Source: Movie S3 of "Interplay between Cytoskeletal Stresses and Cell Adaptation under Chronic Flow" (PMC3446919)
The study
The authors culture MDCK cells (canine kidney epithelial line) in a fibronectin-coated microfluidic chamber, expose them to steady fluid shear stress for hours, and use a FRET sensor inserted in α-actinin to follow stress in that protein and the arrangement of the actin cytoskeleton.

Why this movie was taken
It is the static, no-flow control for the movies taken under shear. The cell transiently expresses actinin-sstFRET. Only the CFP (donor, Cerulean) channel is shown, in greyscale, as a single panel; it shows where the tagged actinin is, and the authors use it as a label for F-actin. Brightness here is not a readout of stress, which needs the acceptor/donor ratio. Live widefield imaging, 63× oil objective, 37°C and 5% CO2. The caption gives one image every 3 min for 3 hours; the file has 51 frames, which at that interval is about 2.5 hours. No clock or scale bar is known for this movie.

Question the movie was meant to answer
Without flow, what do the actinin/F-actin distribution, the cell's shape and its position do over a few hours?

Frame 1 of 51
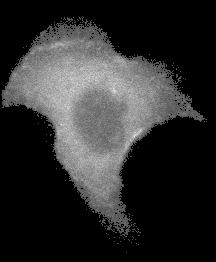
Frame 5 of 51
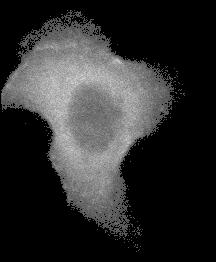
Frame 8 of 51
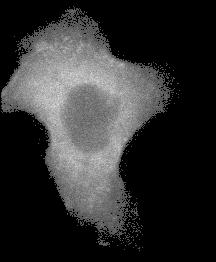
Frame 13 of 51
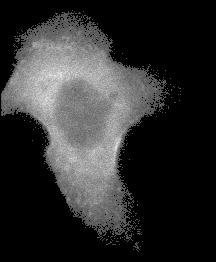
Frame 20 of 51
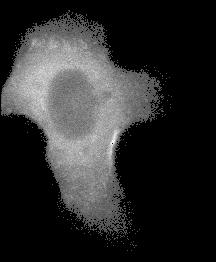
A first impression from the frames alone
The nucleus travels most of its own length inside a cell that largely stays put. Seen: the nucleus shifts steadily away from the lobe and process toward the fan, ending close behind the arc, while the fan margin does not advance. Per the notes, the shift is about four fifths of a nuclear length against about a quarter for the outline centre, and it slows near frame 20 as the cable border stops moving inward. Known: nuclei can be moved by actin flow, actomyosin pull or microtubule motors without the cell travelling. Inference: the matching slowdown suggests lobe-side contraction contributes, but it is one correlation in one cell.

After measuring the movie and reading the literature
Nucleus crosses a cell that barely moves
In one kidney cell kept without flow for two and a half hours, the nucleus slid almost two thirds of its own length towards one side while most of the cell's outer edges ended near where they began, so the nuclear track that the paper uses as cell movement is, in this cell, largely movement inside the cell.

In the one static cell available, the nucleus really does move through the cell. A fitted ellipse travels 42-45 pixels up and left in 51 frames, 0.61-0.64 of a nuclear length. The first reader's four fifths is too high. The outline centre shifts 16 pixels, about a quarter of a nuclear length as stated, but only 4 pixels lie along the nuclear path, and this holds at three mask settings. The fan has no net advance and the lower process does not retract. Drift cannot explain this. The cell does reshape, its right lobe losing 27 pixels, so "stays put" is true of most edges and not all.

The mechanism is not shown. Nucleus and cable border slow together at frame 22, with ranges 21-23 and 21-24, though the horizontal and vertical parts of the nuclear track break at 16 and 33. That shared break is all the evidence for coupling: with each trend removed, the correlation is zero, and the rates agree moderately early and not at all late. The lobe stops ten frames too soon. The nucleus also outruns the border, the gap growing from 10 to 48 pixels, and moves 14 pixels more while the border drifts outward. Contact pushing is therefore excluded. Early reshaping remains a plausible helper, slightly ahead of internal positioning by fan-side or microtubule forces. Recentring in the widest part of the cell fails as a full account because the nucleus overshoots. No force or motor marker was imaged.

The decoupling is not repeated elsewhere. Two nuclei under flow move 0.2-0.3 of a length. One under flow with gadolinium moves half a length, but its outline moves about 26 pixels with it. None is a static cell; S4 is the same cell as S3.

The source shows this cell in Fig. 6d with its nucleus starred as typical static movement, and plots nuclear tracks as cell motility in Fig. 6a. Star positions put the movie at about 27 to 177 minutes. No figure or passage I read compares nucleus with outline. For this cell the nuclear track is a poor proxy for migration; for the other plotted cells that is untested, and the gadolinium cell suggests it is not general.

Nuclei moving independently of the cell centre are known from patterned glioma cells, where dynein and not active myosin was needed. What is new is one unpatterned MDCK example and a caution about one panel.

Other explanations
1. Internal positioning (fan-side pull, or microtubule and dynein) with retraction coincidental: about 35%. For: the nucleus leads the border, continues after it reverses, passes the outline centroid, and shows no residual coupling. Against: no probe; the shared break at frame 22 is unexplained.
2. Passive recentring in the widest part of the cell: about 12% alone. For: the hub moves left and nucleus-hub distance falls from 26 to 3.5 px at frame 31 with strong weighting. Against: it then rises to 14 px; with simple weighting the nucleus ends farther away than it began; the hub hardly rises while the nucleus climbs 25 px. Frame crop affects this.
3. Ordinary migration caught between protrusion and tail retraction: about 6%. For: possible over longer times. Against: no net fan advance, no tip retraction here.
4. Drift, focus or segmentation artefact: under 2%. Overlays fit by eye.

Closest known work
Nearest: PMC3972233, Kiss et al. 2014 (opened in passages; correction PMC4079688 opened in full). In patterned C6 glioma cells nuclei travel within the cell; a representative C6 cell shows no coupling between nucleus and cell centroid; dynein was necessary, active myosin-II dispensable. Same: nucleus moves independently of the outline centre. Differs: glioma, forced bipolar shape, oscillations over at least 14 h. The drug comparison there also counts against a required role for contraction, in that cell type. Left as new: one unpatterned static MDCK cell with a single one-way shift, and the caution about reading its nuclear track as migration.
PMC3446919 (source, opened): same cell and same nuclear shift, called motility; outline not tracked.
PMC8730821 (opened in passages): moving boundaries transmit viscous stress to the nucleus without contact; about shape more than position.
PMC8043254, PMC9120458 (abstract openings only): dorsal actin cables move nuclei away from the leading edge; here the nucleus moves towards the fan.

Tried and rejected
Threshold nuclear mask: clipped late frames, inflated the shift. Arc position: jumps between bright lines. First S5 track: left the nucleus; refitted. S5 as a repeat of decoupling: withdrawn, its outline moves too. Contact pushing by the cable border: gap widens. Recentring as sufficient: overshoot. Frame-scale coupling to cable or lobe: none after trend removal. Suppression of nuclear repositioning by flow: dropped, one static cell cannot show it. Micrometre values not claimed: Fig. 2e bar and Fig. 2f axis imply different scales. Searches 17, 18, 21, 27, 28, 32, 33 gave no closer match.

